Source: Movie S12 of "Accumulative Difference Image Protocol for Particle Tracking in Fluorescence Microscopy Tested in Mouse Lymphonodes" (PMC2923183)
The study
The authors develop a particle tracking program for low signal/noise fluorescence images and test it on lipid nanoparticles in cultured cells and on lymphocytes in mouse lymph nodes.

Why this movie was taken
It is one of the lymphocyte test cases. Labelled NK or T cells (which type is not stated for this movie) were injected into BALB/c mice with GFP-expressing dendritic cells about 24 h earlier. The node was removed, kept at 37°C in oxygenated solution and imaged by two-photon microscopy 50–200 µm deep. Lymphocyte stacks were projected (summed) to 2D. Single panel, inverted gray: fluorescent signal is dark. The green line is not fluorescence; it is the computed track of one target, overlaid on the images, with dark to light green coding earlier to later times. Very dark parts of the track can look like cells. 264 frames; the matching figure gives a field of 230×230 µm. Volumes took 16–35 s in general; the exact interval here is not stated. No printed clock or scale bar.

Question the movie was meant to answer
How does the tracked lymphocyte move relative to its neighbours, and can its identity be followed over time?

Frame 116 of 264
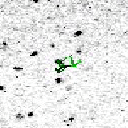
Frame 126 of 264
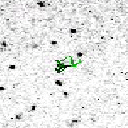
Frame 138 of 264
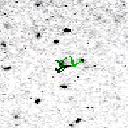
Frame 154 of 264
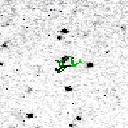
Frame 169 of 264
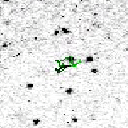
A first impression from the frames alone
A lymphocyte makes a hairpin turn and crawls back along nearly the same line. Seen: the cell darkens near the lower-left corner by frame 105 and runs up and right about 40 µm to a turning point near frames 135-138. It then comes back down and left, ending by frame 165 about 5 µm from where it was at frame 105. By my reading of the sheets, the outward and return lines differ by only a few micrometres over most of their length, less than a cell width. The notes record the reversal but not the retracing. Known: T cells in nodes are reported to crawl along stromal fibres, and the node is tightly packed. Inference: a freely turning walker should rarely retrace its steps, so a fixed fibre, a channel left open between neighbours, or a local cue that flips polarity may guide the cell. It starts and ends beside a faint, nearly stationary signal, which could be an anchor or simply chance.

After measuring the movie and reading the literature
One lymphocyte turns round and retraces its path
In an excised mouse lymph node, one immune cell (1 of 64 track pieces in the joined field) crawled about 45 µm, nearly stopped for a few frames, and crawled back along almost the same bent line, but a single case in flattened images cannot show whether a hidden track in the tissue guided it.

What is missing comes first. Guidance along a fixed route cannot be tested here: the stacks are summed in depth, stroma and dendritic cells are not shown, and there is one event, in 1 of 64 track pieces of one recording.

The first reader's observation holds. A lymphocyte comes into view near the lower-left corner at frames 99-101, crawls up and right for about 45 µm, nearly stops at frames 134-138, and crawls back at similar speed until it fades at frames 165-167. The return line lies on average 1.3 µm, at most 2.9 µm, from the outward line; a second linking run agrees. The movie is an enlarged crop of coarser pixels, so the mean gap is below about one original pixel. Both legs share a bend. It is one cell, present in every frame, and the background does not drift. It appears and fades at nearly the same place, which hints that depth was retraced too; that is inference.

Some measurements go against an exact retrace. The return is offset to one side by up to about 2.6 µm, and the outward pause at the bend is not repeated. 

Does the overlap require a guide? Not on this evidence. Joining real long legs with an exactly reversed first heading gives as close a match in 5% of draws, about 2% with ±45° error, and 7-19% if the return is forced to head for the start. These figures rest on 11 legs from 5 tracks, did not leave out the event's own track, and follow selection of the event by eye. A simulated walk gave no such event but pools slow and fast cells. I put a constraining route at 40%, chance overlap of an ordinary reversal at 40%, and a local cue at 15%. The suggested anchor is weak: the cell passes the faint signal without docking, and nothing visible marks the turn.

No other opened movie repeats it independently: S13 and S3 are crops of the same recording, S7 and S9 have none, and S8's three short candidates are unconvincing or unviewed.

The source paper does not report this cell; its text and Figs 7-9 follow others. The nearest paper opened reports back-and-forth T cells in lung but not as a population feature of lymph nodes; a review places T cells on the reticular network in nodes. What is left as new is one measured example. A useful next step is 3D leg separation over many reversals with stroma labelled.

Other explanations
1. Ordinary reversal of a persistent walker, with overlap by chance in projection: about 40%. FOR: one event among 64 track pieces; 20% of fast steps turn more than 135° at a 4-frame step, though this includes linking errors; splice match 2-19% depending on the assumption. AGAINST: length, repeated bend, common entry and exit place.
2. Local cue or cell contact flipping polarity (unseen GFP dendritic cell, or return to the faint signal near (17, 116)): about 15%. FOR: pause at the turn; the faint signal stays within about 2-3 px over f100-168 near the start and end. AGAINST: nothing visible at the turning point; the cell passes the faint signal and fades rather than docking. GFP cells are not shown, so untested.
3. Two cells making the two legs: about 3%. AGAINST: detection in every frame, including f134-140.
4. Tissue or stage movement: about 2%. AGAINST: background static to 0-1 px; neighbours do not reverse together. FOR: one left-edge signal moved about 2 px, too little for a 45 µm run but enough to affect the leg offset.
5. Legs at different depths (up to 10 planes × 5 µm): cannot be excluded and is compatible with rival 1. Similar brightness and common entry/exit are weak evidence against it.

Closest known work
Nearest: PMC10672806 (opened; eLife 2023). Compares T cell turning in several tissues; lung T cells peak near 160° ('back and forth'), while lymph-node T cells as a population do not show this. Same: reversal of crawling T cells. Differs: turning angles, not overlap of legs. Our one cell (T or NK unknown) does not contradict a population result.
PMC5647329 (opened; Nat Commun 2017): some T cells in inflamed lung move back and forth for tens of minutes; straight runs are guided by vasculature (abstract). The passages read do not measure same-line return.
PMC4865483 (opened; review): most T cells appeared to migrate along the fibroblastic reticular network in the node. Same tissue and proposed guide; no retracing in the passages read.
PMC4334969 (opened): CD8 T cell walks in nodes; no match for reversal or retracing words.
PMC7237890 (abstract only): T cells follow perivascular stromal paths in spleen, one-way.
Left as new: only one measured example of a close same-line return of about 45 µm in a node.

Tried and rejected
Two-cell swap (continuous track). Drift. A first automatic linking run with a narrow gate broke this track and missed the event; a wider gate recovered it, so the count of other reversals depends on linking too. The pooled memory-one walk was judged too harsh a null; replaced by splicing real legs, itself limited by 5 tracks and by not excluding the event. S8 candidates were not counted (capsular noise; one of three viewed).

